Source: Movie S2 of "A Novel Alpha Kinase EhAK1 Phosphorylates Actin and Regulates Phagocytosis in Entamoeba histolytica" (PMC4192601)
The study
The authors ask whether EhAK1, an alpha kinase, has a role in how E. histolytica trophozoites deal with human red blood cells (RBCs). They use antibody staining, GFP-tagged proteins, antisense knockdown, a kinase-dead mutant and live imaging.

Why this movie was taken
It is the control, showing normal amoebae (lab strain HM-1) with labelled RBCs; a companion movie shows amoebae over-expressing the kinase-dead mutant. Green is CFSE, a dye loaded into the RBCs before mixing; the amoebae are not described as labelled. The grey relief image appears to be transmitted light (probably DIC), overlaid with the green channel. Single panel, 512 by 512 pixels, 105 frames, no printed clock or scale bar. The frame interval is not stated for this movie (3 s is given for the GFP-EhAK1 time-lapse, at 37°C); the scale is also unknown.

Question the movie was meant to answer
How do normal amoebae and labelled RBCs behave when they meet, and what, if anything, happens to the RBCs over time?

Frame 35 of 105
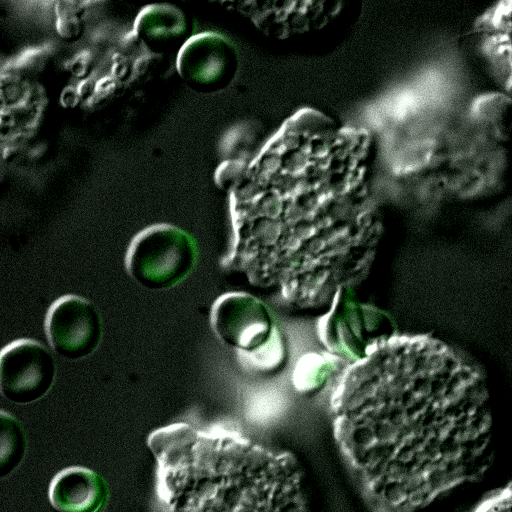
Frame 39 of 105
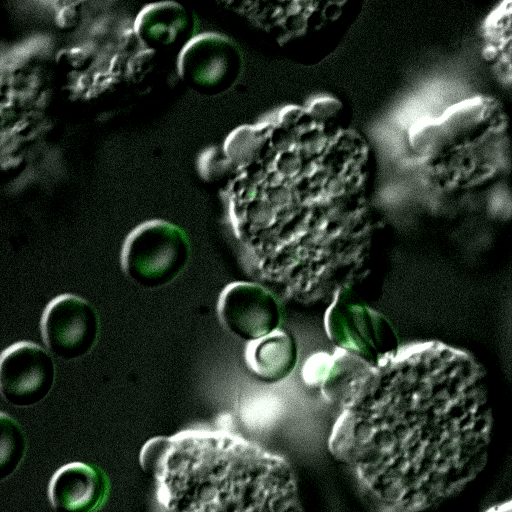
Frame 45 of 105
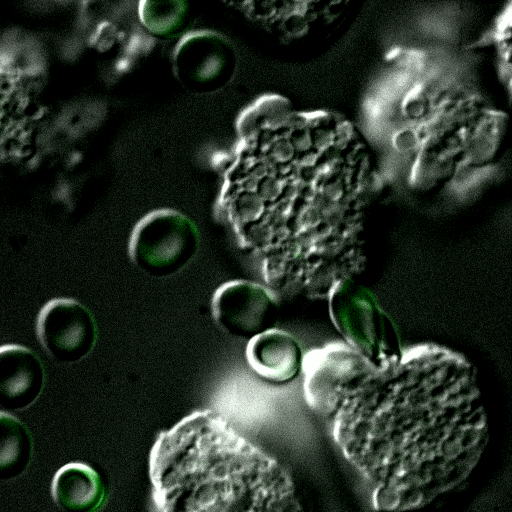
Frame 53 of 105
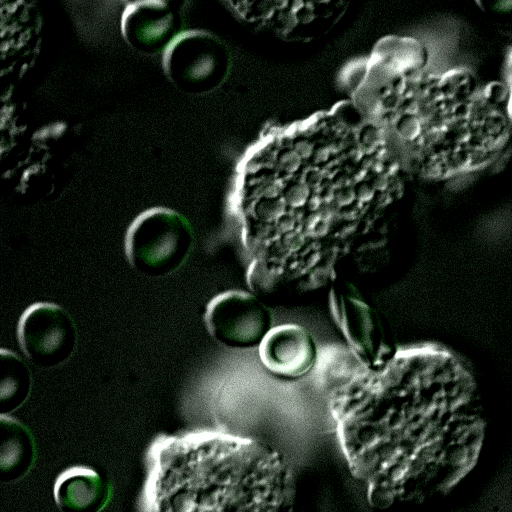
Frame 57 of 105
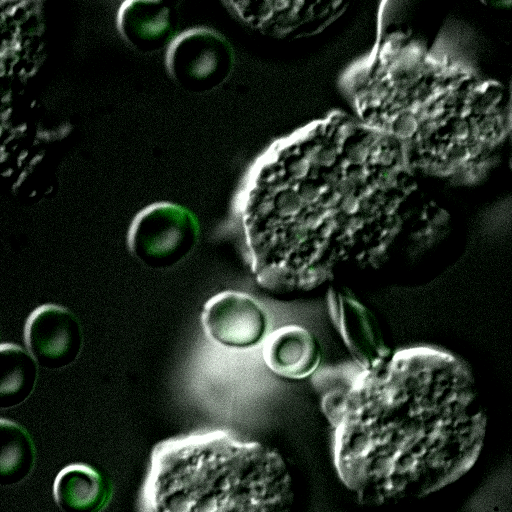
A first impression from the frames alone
Possible siphoning of red-cell content through a narrow neck, instead of uptake by a wide cup. Frames: the lower amoeba holds the prey at one small constricted patch with refractile beads, on and off from about frame 33 to 57. The prey thins from a broad pleated body (frame 39) to a narrow spindle (frames 53 to 57). From frame 49 a refractile patch appears inside the amoeba, roughly half a red-cell width behind the neck. By frame 76 that place shows a round CFSE-bearing body. No wide cup is seen at any time. Established knowledge: red cells are very deformable, and suction-like uptake of deformable red cells through a narrow channel has been described in Entamoeba. Inference: the pleats, neck, beads, thinning prey and internal body could be one slow process, which would explain why entry was never seen as cup closure. Against it, the patch lacked clear CFSE at first, focus shifted at frame 76, and the spindle may have thinned by turning edge-on.

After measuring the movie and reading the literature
"Siphoned" red cell may be a second swallowed cell
In the single event filmed, the green body that appears inside the lower amoeba is more likely a separate red cell that a broad pseudopod covered earlier, hidden for a while by focus, than material sucked through the narrow grip beside it, although the film cannot prove this.

What cannot be tested comes first. With one focal plane and saturated DIC, this movie cannot show whether a channel joins the neck to the internal body, nor balance the dye. Everything below concerns one event in one amoeba.

The first reader saw three real things: a beaded, narrow grip on pleated red-cell material, a bright patch behind it from about frame 49, and a round green body there at frame 76. Joining them as siphoning is not supported.

A second labelled red cell was overlooked. It lies left of the grip at frames 28-40, and a broad clear pseudopod covers it at frames 35-48. Closure is not resolved. While it is being covered, a faint glow stands above all control discs left of the neck (+2.1 to +2.8 grey levels, frames 44-50), while the area behind the neck is still at background. Only from frame 50-51 does the latter brighten, as the left fades. Entry through the neck would predict the opposite order. No excess is found at the body's site at frames 43-48.

The abrupt appearance at frame 76 is a focus change. Free-cell CFSE falls tenfold from frame 73 to 76, and once focus returns the body is undetected at frames 103-105. The paper's z-series shows ingested cells entering and leaving view similarly.

Three results go against my reading. A tracker started on the second red cell reaches the body, but run backward it does not return, and two of four control seeds also reach the body; my earlier centroid path is withdrawn. The stretched material loses half its CFSE at frames 51-52, just as the area behind the neck brightens, and a nearby free red cell does not dim. The body also measures larger than the partly saturated second red cell. On the other side, the stretched material regains signal by frame 60 at constant length, which suits turning or folding better than emptying. It is lost when the upper amoeba advances over it at frames 59-66.

No siphoning was seen in the two other movies; one cannot test it, and the other gives a weak negative from one held cell in a mutant.

Nearest in print is PMC4066688, where two trophozoites stretch and divide shared erythrocytes. PMC5524646 found tunnels for other prey but could not clearly detect red-cell trogocytosis. Nothing new is demonstrated here. I put about 75% on ordinary uptake of the second red cell and 10% on siphoning; fast z-stacks would decide.

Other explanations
A. Siphoning through the neck fills the body. For: patch is just behind the neck; spindle signal halves as the area below the neck brightens. Against: no CFSE channel visible at the neck; left side lights first; spindle signal partly recovers by f60; an alternative red cell is in view. About 10%.
B. The body was swallowed before the grip and only revealed by focus. For: focus does hide it. Against: no excess at the site at f43-48. But a fully defocused body could give no signal. About 10%.
C. The second red cell was pushed out of focus, not ingested, and the body has another source. Against: not seen to reappear beside the amoeba. About 5%.
D. Additional nipping of fragments at the beaded neck, compatible with (1). For: beads; small CFSE specks inside at f70-74. Against: such specks also occur before the grip at f24-31. About 10%, untestable here.
E. Thinning by turning or folding rather than loss. For: one-frame change, later recovery, constant length. Against: nearby red cell unchanged, so general defocus is excluded. About 65%, compatible with (1).

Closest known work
PMC4066688 (opened) is nearest: video microscopy, Fig. 4(b), two E. histolytica trophozoites adhere to and distort the same erythrocytes, compete, the group breaks and both capture part. Same: shared prey under tension. Differs: a larger group, no CFSE, no internal body followed.
PMC5524646 (opened in passages): thin tunnels in trogocytosis of live CHO/Caco-2 cells; the authors could not clearly detect trogocytosis of RBCs and saw cups and phagosomes for labelled RBCs. Same: cup uptake of labelled RBCs. Differs: tunnels concern other prey.
PMC8616307 (passages) and PMC3038552 (passages): no red-cell siphoning in E. histolytica in the passages returned. The suction-like uptake that the first reader recalled was not located. What is left as new: nothing that this movie demonstrates.

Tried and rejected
Whole-amoeba peak search: dominated by a free RBC and specks. First spindle measure: contaminated by the second RBC and beads; a check is usable only from f42. Glow centroids: rejected as a track because they sit at null level at f42-46. Peak tracker: forward run succeeds, backward run fails and 2 of 4 controls also reach the body, so it is not used for identity. General defocus as the cause of spindle loss at f51-52: rejected by the nearby free RBC. G minus R is flat at 12.0-12.9 for R 20-200 but fails in dark or saturated DIC, so no CFSE mass balance was attempted.

